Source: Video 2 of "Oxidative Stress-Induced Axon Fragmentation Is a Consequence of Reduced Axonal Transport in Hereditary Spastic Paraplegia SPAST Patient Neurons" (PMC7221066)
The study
The authors make induced pluripotent stem cells from skin fibroblasts of three healthy controls and three patients with different SPAST mutations, and differentiate them into forebrain neurons. SPAST encodes spastin, a microtubule-severing protein. They examine microtubules, organelles and axon integrity, and test oxidative stress and two tubulin-binding drugs (epothilone D and noscapine).

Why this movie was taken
It is the patient example of live peroxisome imaging in axons; Video 1 is the matching control. Peroxisomes are labelled with GFP (green spots on black). Single panel, labelled "Patient axon". Two slanting red lines appear to mark the course of the axon, with "Distal" at the upper end and "Proximal" at the lower end. The movie covers two minutes in 121 frames, so about 1 s per frame; no clock is printed. Scale bar 10 µm. Which patient line is shown is not stated; no drug treatment is mentioned.

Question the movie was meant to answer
How do individual peroxisomes behave along a patient axon over two minutes, and how does this compare with a control axon?

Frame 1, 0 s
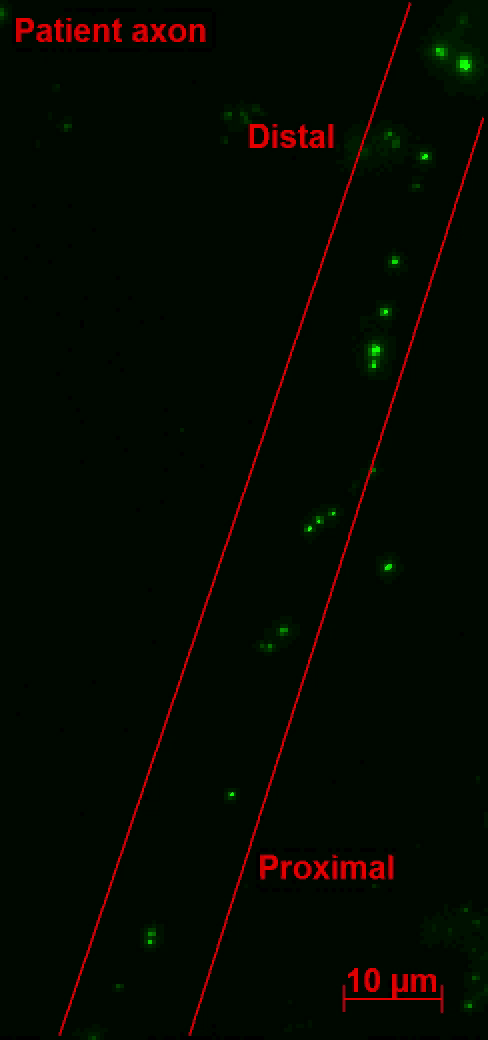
The system is a stretch of axon, roughly 100 µm long, from a patient-derived forebrain neuron. Its GFP-labelled peroxisomes are small organelles that oxidise very-long-chain fatty acids and both make and break down hydrogen peroxide. The axon membrane, microtubules and motors are unlabelled, so the peroxisomes alone trace its path. Axonal microtubules generally point their plus ends distally, so kinesins would carry peroxisomes outward and dynein back toward the cell body. In other mammalian cells, most peroxisomes jiggle or pause at any moment while a minority make long, fast runs. Spastin cuts microtubules, and its mutation could alter the tracks and thereby how often peroxisomes engage motors, how far they run or how fast; the movie tests this in living axons.

At the start, the axon holds a sparse, uneven chain of a dozen or more peroxisomes. Some sit alone; others lie in close pairs or a short row of three, separated by empty stretches of several micrometres. The closest pairs could be neighbours, dividing organelles or peroxisomes held at the same site. Dim, hazy signal near the distal end probably comes from peroxisomes out of focus or in another process. One frame cannot tell moving peroxisomes from stationary ones, and spacing alone does not indicate a transport defect.

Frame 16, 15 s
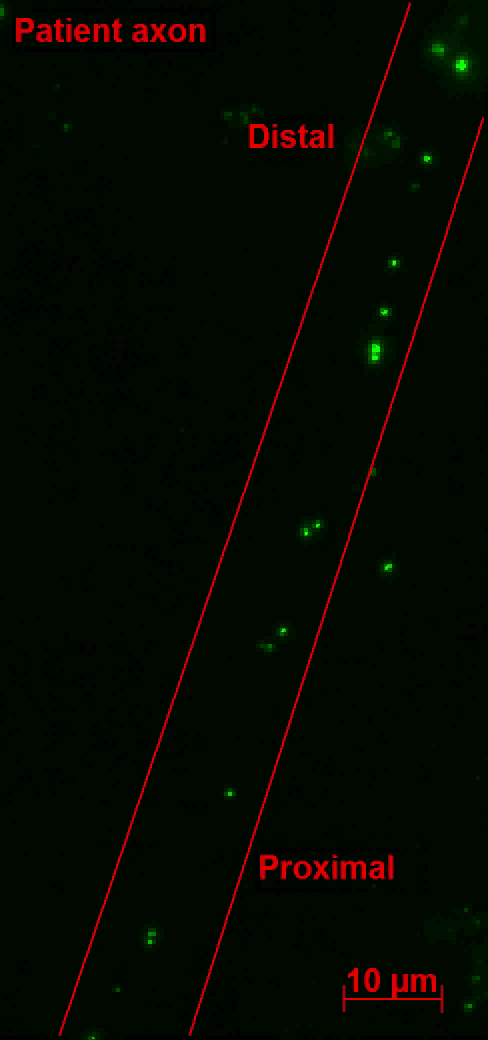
Most peroxisomes stay near their starting sites, with shifts of only a few tenths of a micrometre, as expected for organelles that are tethered, confined or not under sustained motor pull. The clear exception is the distal member of the row of three. It holds its place until about 8 s, then moves roughly 2 µm proximally in about 4 s and is no longer separate from the middle peroxisome. A brief pull by dynein could explain this short run toward the cell body, though motion of a tether or of the axon's contents is possible. The two probably overlap below the resolution limit, since mature mammalian peroxisomes are not known to fuse.

In the bright pair farther distal, the two peroxisomes draw closer by 15 s. The gap narrows by less than 1 µm, so local jostling is enough to explain it. One short run shows that movement is possible here, but says little about a patient-specific defect.

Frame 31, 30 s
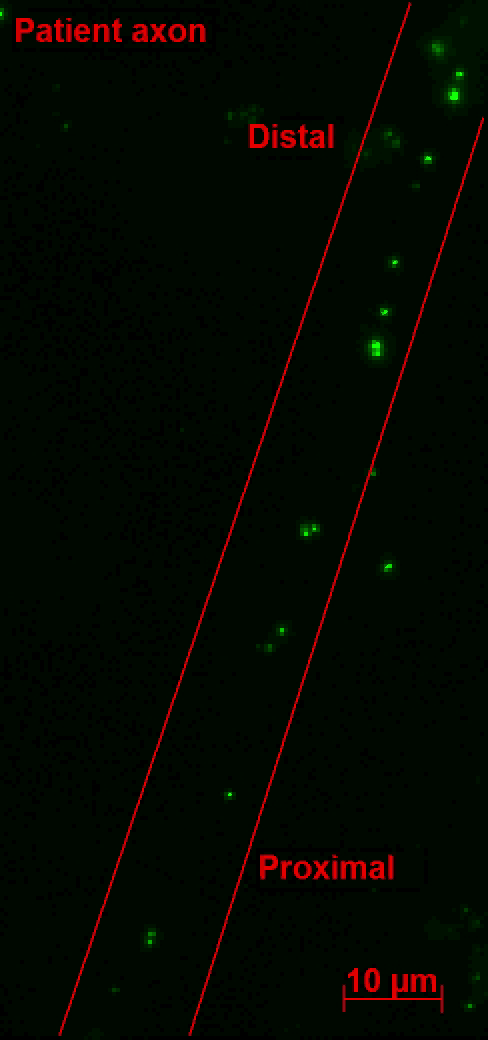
Dynein has probably engaged one bright peroxisome near the distal end of the axon, producing the clearest run so far. It starts to creep toward the cell body at about 16 s, covering roughly 1 µm by 21 s, then speeds up and gains another 2.3 µm by 25 s, averaging near 0.6 µm/s. It then stalls and slips back about 0.6 µm at 26 to 27 s before regaining most of that by 30 s. Creep, burst, slip and stall fit brief motor engagement against opposing motors, a tether or an obstacle; severed tracks are one possibility this axon alone cannot test.

The run leaves a smaller peroxisome behind. The bright spot elongates at about 22 s and resolves into two by about 23 s, and the smaller one stays roughly 1 µm proximal to where the spot began. No separate peroxisome was visible at that place earlier, so the two probably travelled the first micrometre together and then parted. Two adhering peroxisomes pulled apart, or fission of one under tension, both fit. Because the second and the other peroxisomes nearby stay behind, the whole axon did not slide.

Elsewhere, peroxisomes remain confined. Two close pairs change spacing or position by only about half a micrometre, consistent with local jostling.

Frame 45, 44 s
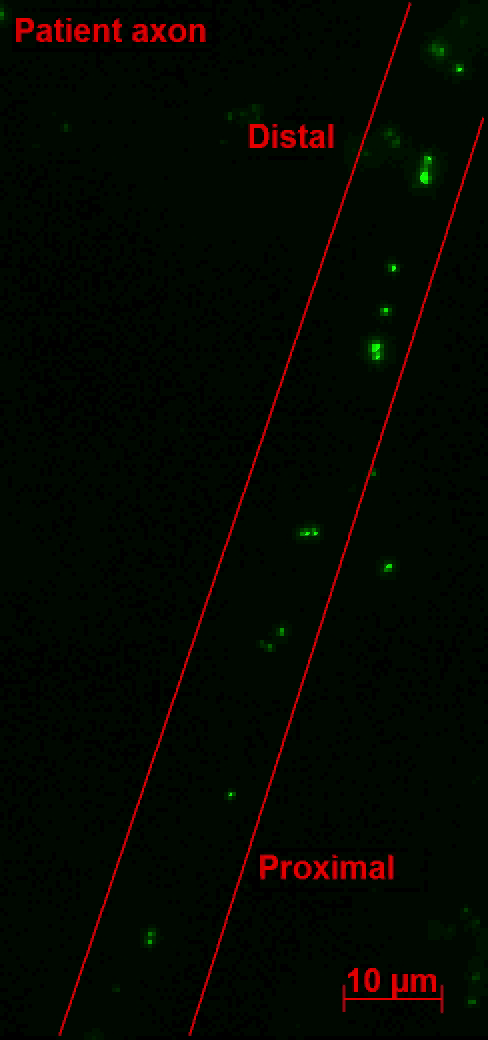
Dynein has probably resumed hauling the bright peroxisome that stalled earlier. It covers nearly 9 µm toward the cell body in 14 s, averaging about 0.6 µm/s, within the usual range for dynein-driven cargo. It starts slowly, advances unevenly and is fastest from about 38 to 42 s, at roughly 1 µm/s. The earlier stall was therefore a pause, making a permanent break in the track there unlikely. A pause followed by faster travel fits motors detaching and rebinding, or dynein overcoming an opposing kinesin.

On its way, the peroxisome reaches a stationary one, overlaps it at 42 s and lies beyond it by 44 s, while the other stays in place. The runner therefore passed without dislodging its neighbour, possibly by using another microtubule in the bundle. This stretch of patient axon still supports sustained retrograde transport.

The next peroxisome ahead, still more than 9 µm from the runner, shifts about 1 µm toward the cell body between 38 and 44 s after wavering by a few tenths of a micrometre. Its own brief motor pull or a local strain in the cytoskeleton could explain this; its nearest proximal neighbour does not follow. Midway along the axon, one spot of the pair briefly resolves into two at 36 to 37 s, so the row of three seen at the start probably still overlaps there rather than having fused. The others remain confined.

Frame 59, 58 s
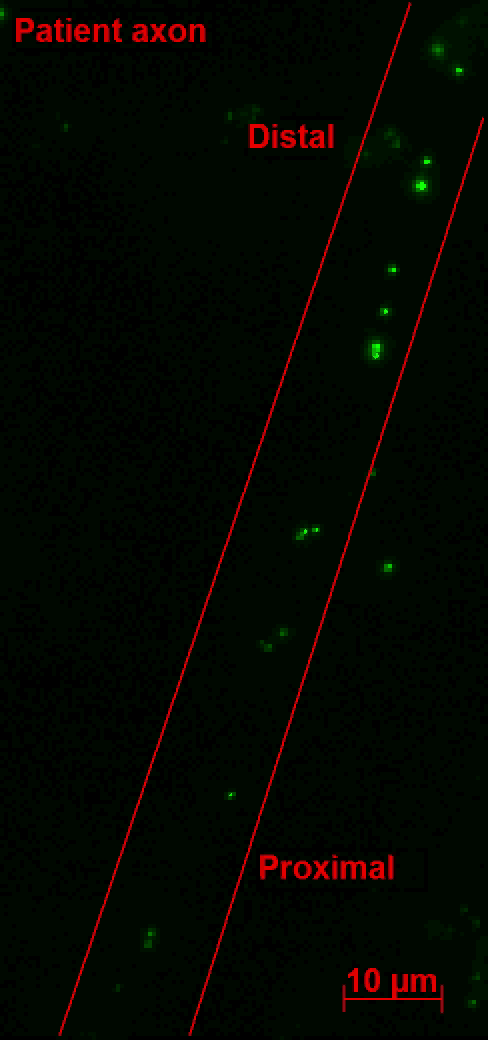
The dynein-driven run ends with an overshoot, and the runner is again held in place. It advances about 1.3 µm more toward the cell body by 48 s, then slips back nearly half a micrometre by 52 s and shows no net progress through 58 s. It now rests about 2.5 µm proximal to the peroxisome it passed, which has barely moved. Its resting place lies within about half a micrometre of where a dim, stationary peroxisome sat until the runner's glow covered it, so a labelled organelle is at the pause site. Crowding or a shared tether there could hold the runner, and the slip after the overshoot fits an elastic link or kinesin pulling back. Motor detachment, an unlabelled organelle or the end of a microtubule could equally explain the halt. Since this peroxisome already restarted once, another pause is the simplest reading, but only a later run would show it.

The next peroxisome on its path is still more than 8 µm away and settles about 0.8 µm proximal to its position at the start, holding steady there. The other peroxisomes remain confined. The close pair midway along the axon changes its spacing and tilt by about half a micrometre, without either member travelling away, which fits local jostling rather than transport.

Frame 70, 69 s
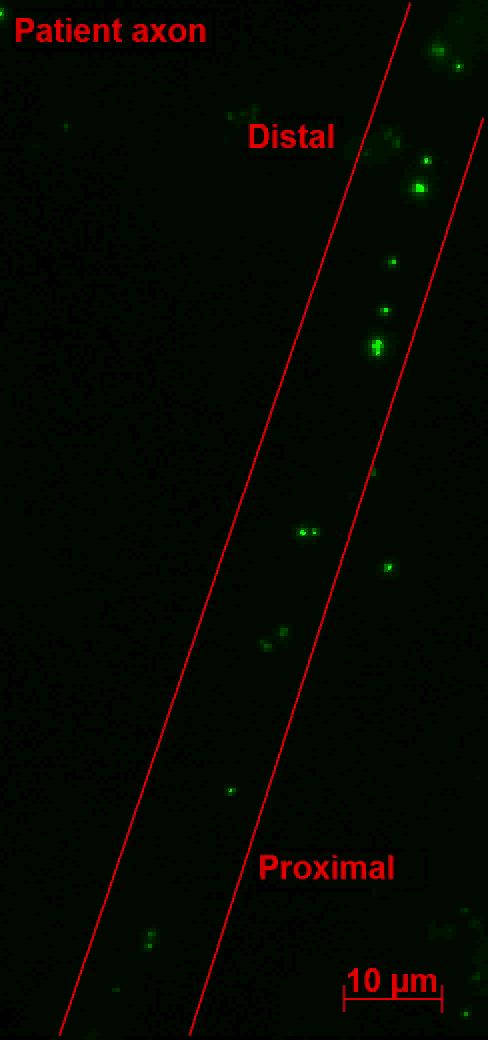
The runner remains held. It creeps only about 0.3 µm toward the cell body, mostly around 61 s, and stays about 3 µm proximal to the peroxisome it passed. Its pause has now lasted about 20 s, longer than the earlier stall, so either firmer tethering or balanced motors is plausible, though a restart is still possible.

The next peroxisome on its path goes back to where it started. It stays put until about 65 s, then shifts roughly 0.8 µm distally, mostly between 67 and 69 s at about 0.3 to 0.4 µm/s, reaching the site it occupied before its proximal shift around 40 s. A brief kinesin pull is possible, but a return to the old site fits recoil of an elastic tether, or a tug from a moving microtubule or unlabelled organelle, at least as well. Its nearest proximal neighbour hardly moves, so this is not a slide of the whole axon; continued distal travel beyond the old site would favour kinesin.

The other axonal peroxisomes shift by half a micrometre or less. The midway pair closes slightly and reopens, which again fits confined jostling.

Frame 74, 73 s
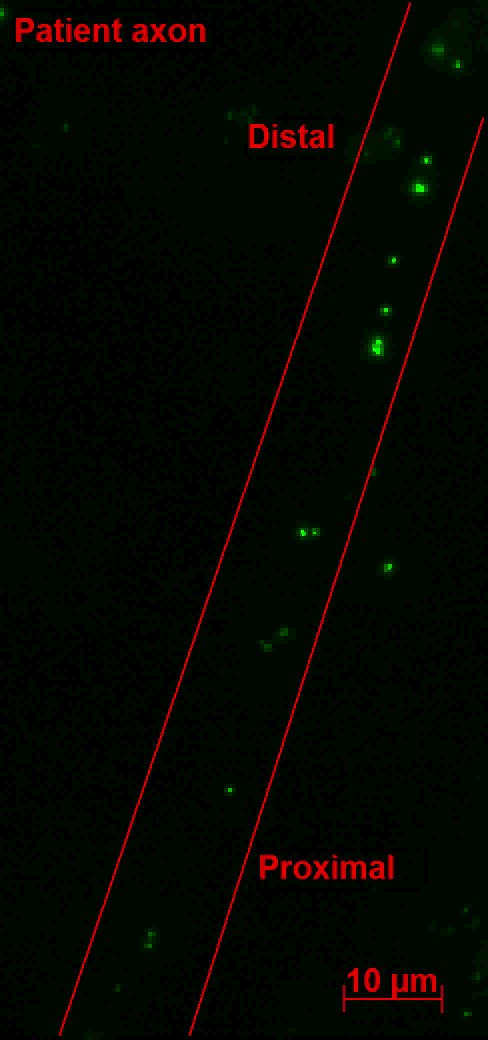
The peroxisome that returned distally has not gone on to a sustained run. After 69 s it overshoots its starting site by about 0.3 µm at 70 s, then slips back about 0.2 µm and stays near that site through 73 s. The whole excursion is therefore a little over 1 µm and ends almost where the peroxisome began the movie, which weakens the case for continuing kinesin transport. A brief kinesin engagement, or recoil of a tether that has now relaxed, fits better. Holding one position, then the other, suggests two favoured sites about 1 µm apart rather than free jiggling.

The runner remains held about 3 µm proximal to the peroxisome it passed, with no measurable progress, so its pause has reached about 24 s. The midway pair only tilts and recovers, and the other peroxisomes stay confined. Even motor-competent peroxisomes in this axon spend most of their time paused, but that is common in axons and does not by itself point to a SPAST effect.

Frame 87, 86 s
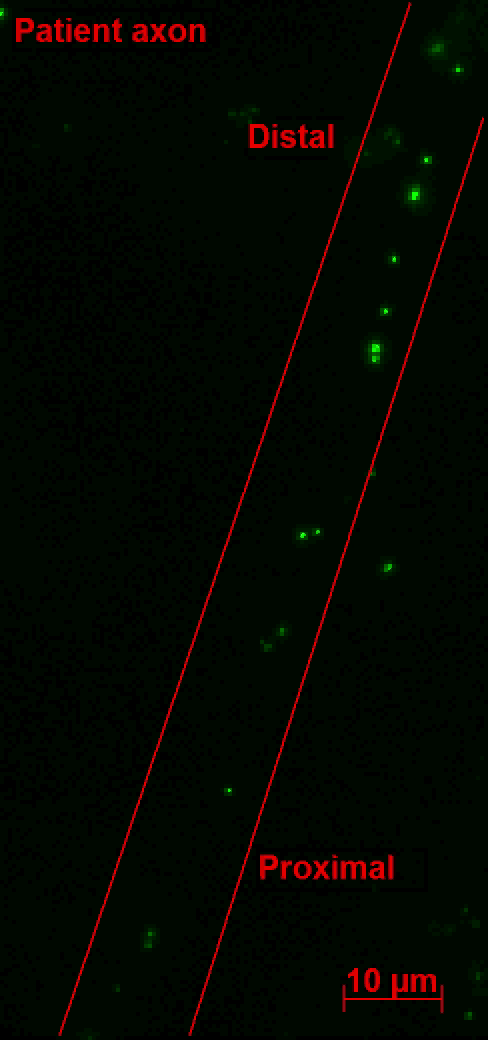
Dynein has probably re-engaged the runner after a pause of nearly 30 s. The runner holds still until about 77 s, creeps toward the cell body, then moves fastest between 82 and 84 s, at roughly 0.3 to 0.4 µm/s. It slips back slightly by 86 s, for a net gain near 0.9 µm, and now lies about 3.7 µm proximal to the peroxisome it passed, which stays put. This argues against a permanent anchor or dead-end track at the pause site. The slow step and slip fit weak dynein engagement, or resistance from kinesin or an elastic tether, and do not yet amount to a new run.

The peroxisome that stepped distally wavers by less than half a micrometre but keeps most of its gain. The bright cluster proximal to it shifts about 0.6 µm proximally, and its two parts become clearer along the axon; closely apposed peroxisomes rearranging explains this more simply than fission. The midway pair widens by about half a micrometre, again within local jostling.

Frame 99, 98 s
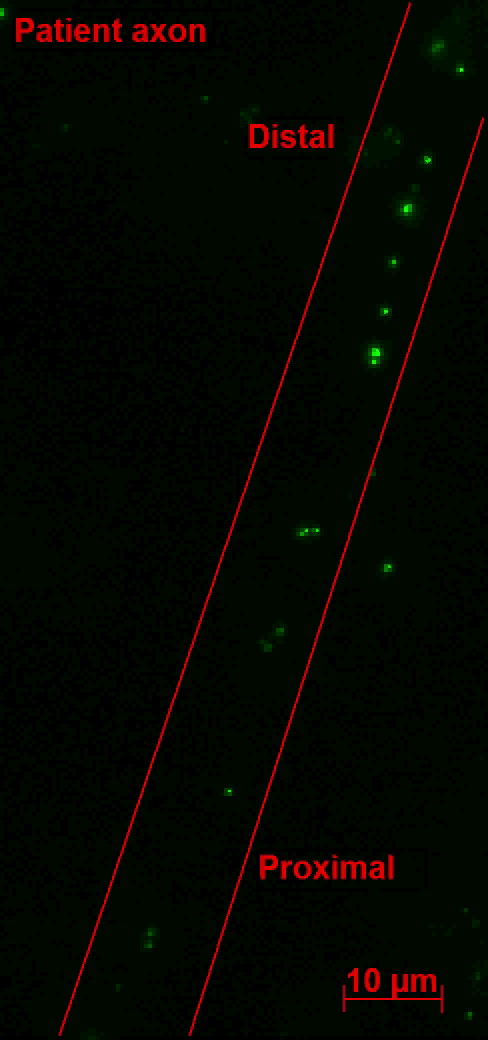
Dynein probably keeps pulling the runner, but against clear resistance. It moves about 1 µm toward the cell body by 90 s, holds, slips back roughly 0.4 µm at 94 s, then regains that ground and more by 98 s. The net gain is about 1.6 µm, averaging 0.13 µm/s, far slower than its run near 0.6 µm/s. Repeated advance and slip fits a few dyneins working against kinesin, an elastic tether or a crowded stretch; the sequence cannot separate these. The runner now lies about 5.4 µm past the peroxisome it overtook, which has barely moved, so this is not axon sliding.

A dim spot re-emerges just distal to the runner as it leaves. It lies where a dim peroxisome sat before the runner arrived, so it was almost certainly hidden in the runner's glow rather than shed by fission.

The bright cluster shifts about half a micrometre proximally between 88 and 92 s, both parts together, then its smaller part closes up slightly; a short tug on linked peroxisomes would do this. The peroxisome that returned distally drifts about 0.3 µm proximally, still within its confined range. The midway pair narrows its gap by a similar amount. Outside the marked axon, a dim peroxisome leaves a hazy group at about 97 s and moves about 3 µm by 98 s, so another neurite probably also supports fast transport.

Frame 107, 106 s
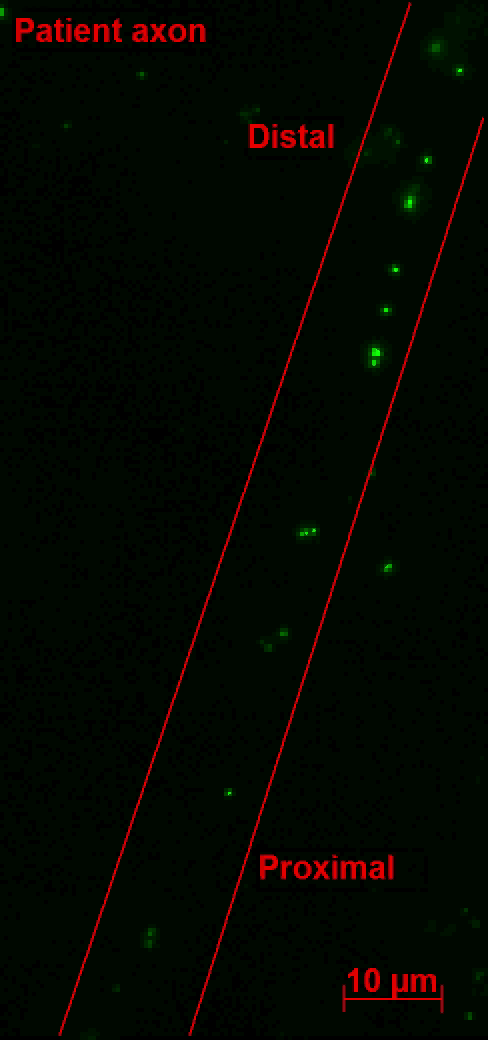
The runner loses ground: it moves back about 1 µm distally between 99 and 102 s, regains a few tenths of a micrometre and holds about 4.6 µm past the peroxisome it overtook, for a net loss near 0.7 µm. Kinesin outpulling a few dyneins, or dynein letting go of a stretched tether, could explain this. The dim spot beside it stays in place as the runner returns, as a separate peroxisome would.

The next peroxisome proximally shifts the opposite way at about the same time, about 0.5 µm toward the cell body by 102 s and 0.75 µm by 106 s. This brings it back to the more proximal site it held from about 48 to 65 s, so it has now occupied each of two sites about 1 µm apart twice. Confinement between two tether points fits this better than transport. The opposing shifts rule out whole-axon sliding; a shared cytoskeletal strain is possible, but may be coincidence.

Outside the marked axon, the dim peroxisome travels about 7 µm, averaging 0.9 µm/s with a pause around 101 to 103 s. Its neurite's orientation is unknown, so its motor is too. The midway pair narrows slightly; the others remain confined.

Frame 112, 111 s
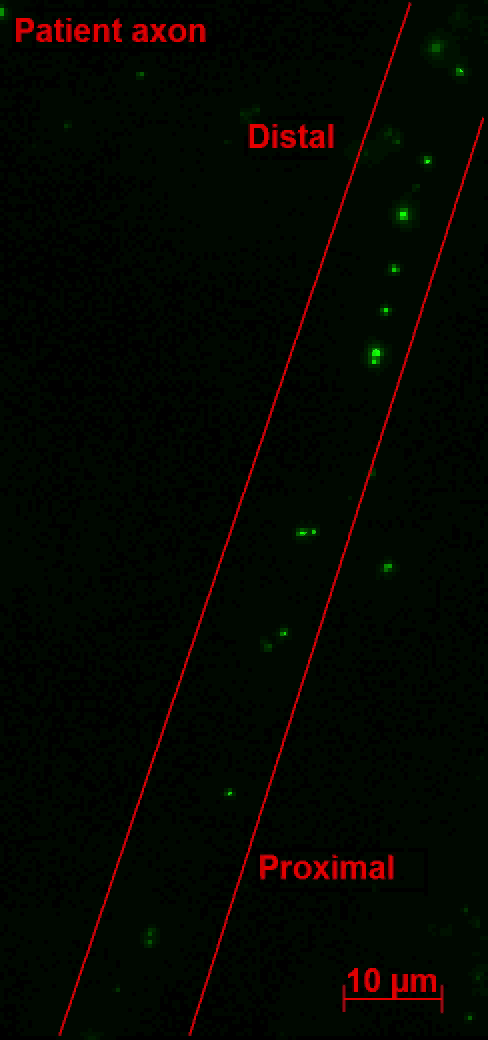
Dynein has probably regained the upper hand on the runner. After its distal slip, it moves about 1.3 µm toward the cell body, roughly half of this between 106 and 107 s, at about 0.7 µm/s. That matches its earlier long run, but the burst does not last: the runner slows, stalls from 108 to 109 s, then creeps forward. It now lies about 6 µm past the peroxisome it overtook, roughly 0.6 µm beyond its previous farthest point. Passing that point weakens the idea of a fixed, short tether pulling it back, and favours intermittent dynein pulling against kinesin or local crowding, though a stretching or slipping tether remains possible.

The dim spot stays in place as the runner leaves again, now about 3 µm behind it, which further supports a separate, confined peroxisome.

The next peroxisome proximally holds its position rather than mirroring the runner, so the earlier opposing shifts were probably coincidental. The midway pair widens only slightly, and the others remain confined.

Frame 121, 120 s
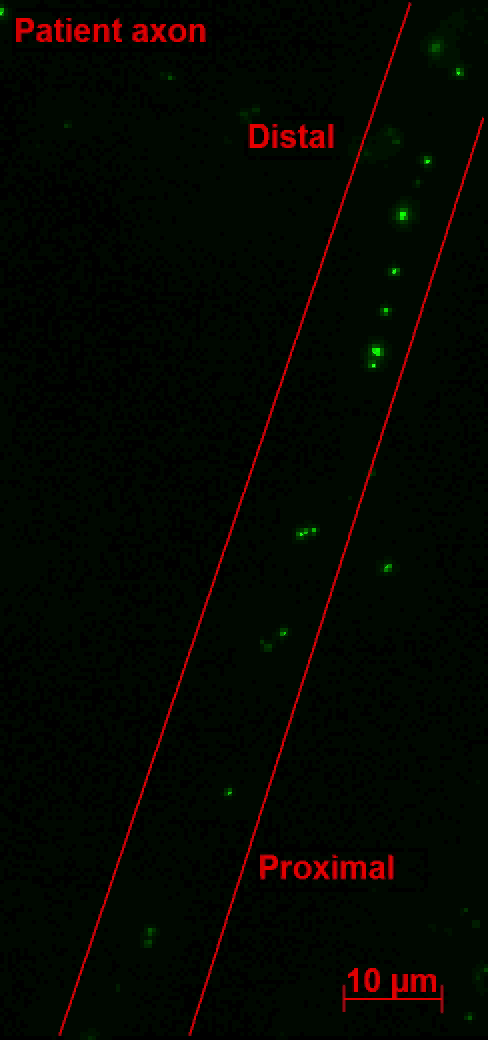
The runner has stalled again: motors are probably balanced, or dynein has let go. It slips back about 0.3 µm by 113 s, holds, then regains slightly more by 120 s, ending about 6 µm past the peroxisome it overtook. The dim spot shifts roughly 0.4 µm distally while the runner holds, so it is confined rather than strictly stationary; moving independently still favours a separate peroxisome.

In the bright cluster, the smaller proximal member drifts away, widening the gap by about half a micrometre. Closely apposed peroxisomes separating explains this most simply, though late fission remains possible. Outside the marked axon, the dim peroxisome reverses: after resting since 106 s it runs about 3 µm back along its path between 112 and 114 s, near 1.5 µm/s, then stops. Fast movement in both directions by one organelle fits kinesin and dynein taking turns on it, unless the microtubules there run both ways.

Over two minutes, one peroxisome in this axon travels roughly 16 µm retrogradely in bursts, while most stay confined. Retrograde transport therefore persists; whether runs are rarer than normal requires many control and patient axons.

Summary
Peroxisomes ride microtubules, probably with dynein pulling them toward the cell body and kinesin outward, but in this patient axon most stay confined within about a micrometre for the full two minutes. From 8 to 12 s, one member of a row of three moves about 2 µm proximally and joins its neighbours. A bright runner at the distal end creeps from about 16 s, leaves a smaller companion behind at 22 to 23 s and pauses from 25 s. It then covers nearly 9 µm by 44 s, peaking near 1 µm/s, and passes a resident peroxisome without dislodging it. It overshoots, slips back and stalls for almost 30 s beside a dim resident peroxisome, then alternates advances, slips and holds from 78 to 120 s, for a net retrograde total of roughly 16 µm.

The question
The movie answers the first part for this axon: of a dozen or more peroxisomes, one makes long retrograde runs and one makes a single short run; the rest jostle or shift by about 1 µm. No sustained anterograde run appears in the marked axon. The frames at 0 and 44 s show the long run, 73 s the pause, and 98 and 120 s the slower progress. Fast retrograde transport is therefore possible here.

The matching control movie looks different. Most of its peroxisomes are also nearly stationary, but in the same two minutes at least four runs exceed 15 µm, in both directions, the fastest near 2 µm/s. That fits runs being rarer in patient axons, but these are single examples chosen for display and do not prove it. In olfactory cells from other SPAST patients, fewer peroxisomes move fast (2.3% against 10%) while the number and duration of bursts in the fast ones are normal (PMC4882512). A single runner is compatible with that. Whether its lower speed is typical, and any role of spastin, needs many axons per line.

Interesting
The runner's long pause (about 49 to 78 s) lies within about half a micrometre of where the dim peroxisome sat at 0 s. Resident organelles may mark pause sites, through crowding, shared tethers or microtubule ends. Confidence is low, from one event. Compare pause positions with resident peroxisomes against randomised positions, with microtubule ends and ER labelled.

After 78 s the runner advances and slips, losing about 1 µm between 99 and 102 s before passing its previous farthest point. Opposing motors or a stretching tether could cause this. The motion is clear; the cause is not. In hippocampal neurons, raising the ER tether protein ACBD5 lowers the number of motile peroxisomes without changing their speed (PMC6307868). Faster tracking with acute dynein or kinesin inhibition, or with ACBD5 or VAPB altered, could separate these causes.

The peroxisome next along the runner's path sits at one site until about 38 s, at another about 1 µm proximal from 47 to 65 s, steps back, and drifts to the proximal site again by 106 s. Two tether points would explain this; that is a guess. The row of three mostly shows two spots after 12 s but briefly resolves into three at 36 to 37 s, so overlap there is likely and fusion unlikely. Super-resolution imaging with ER labelled, and photoactivation of single peroxisomes, would test both.

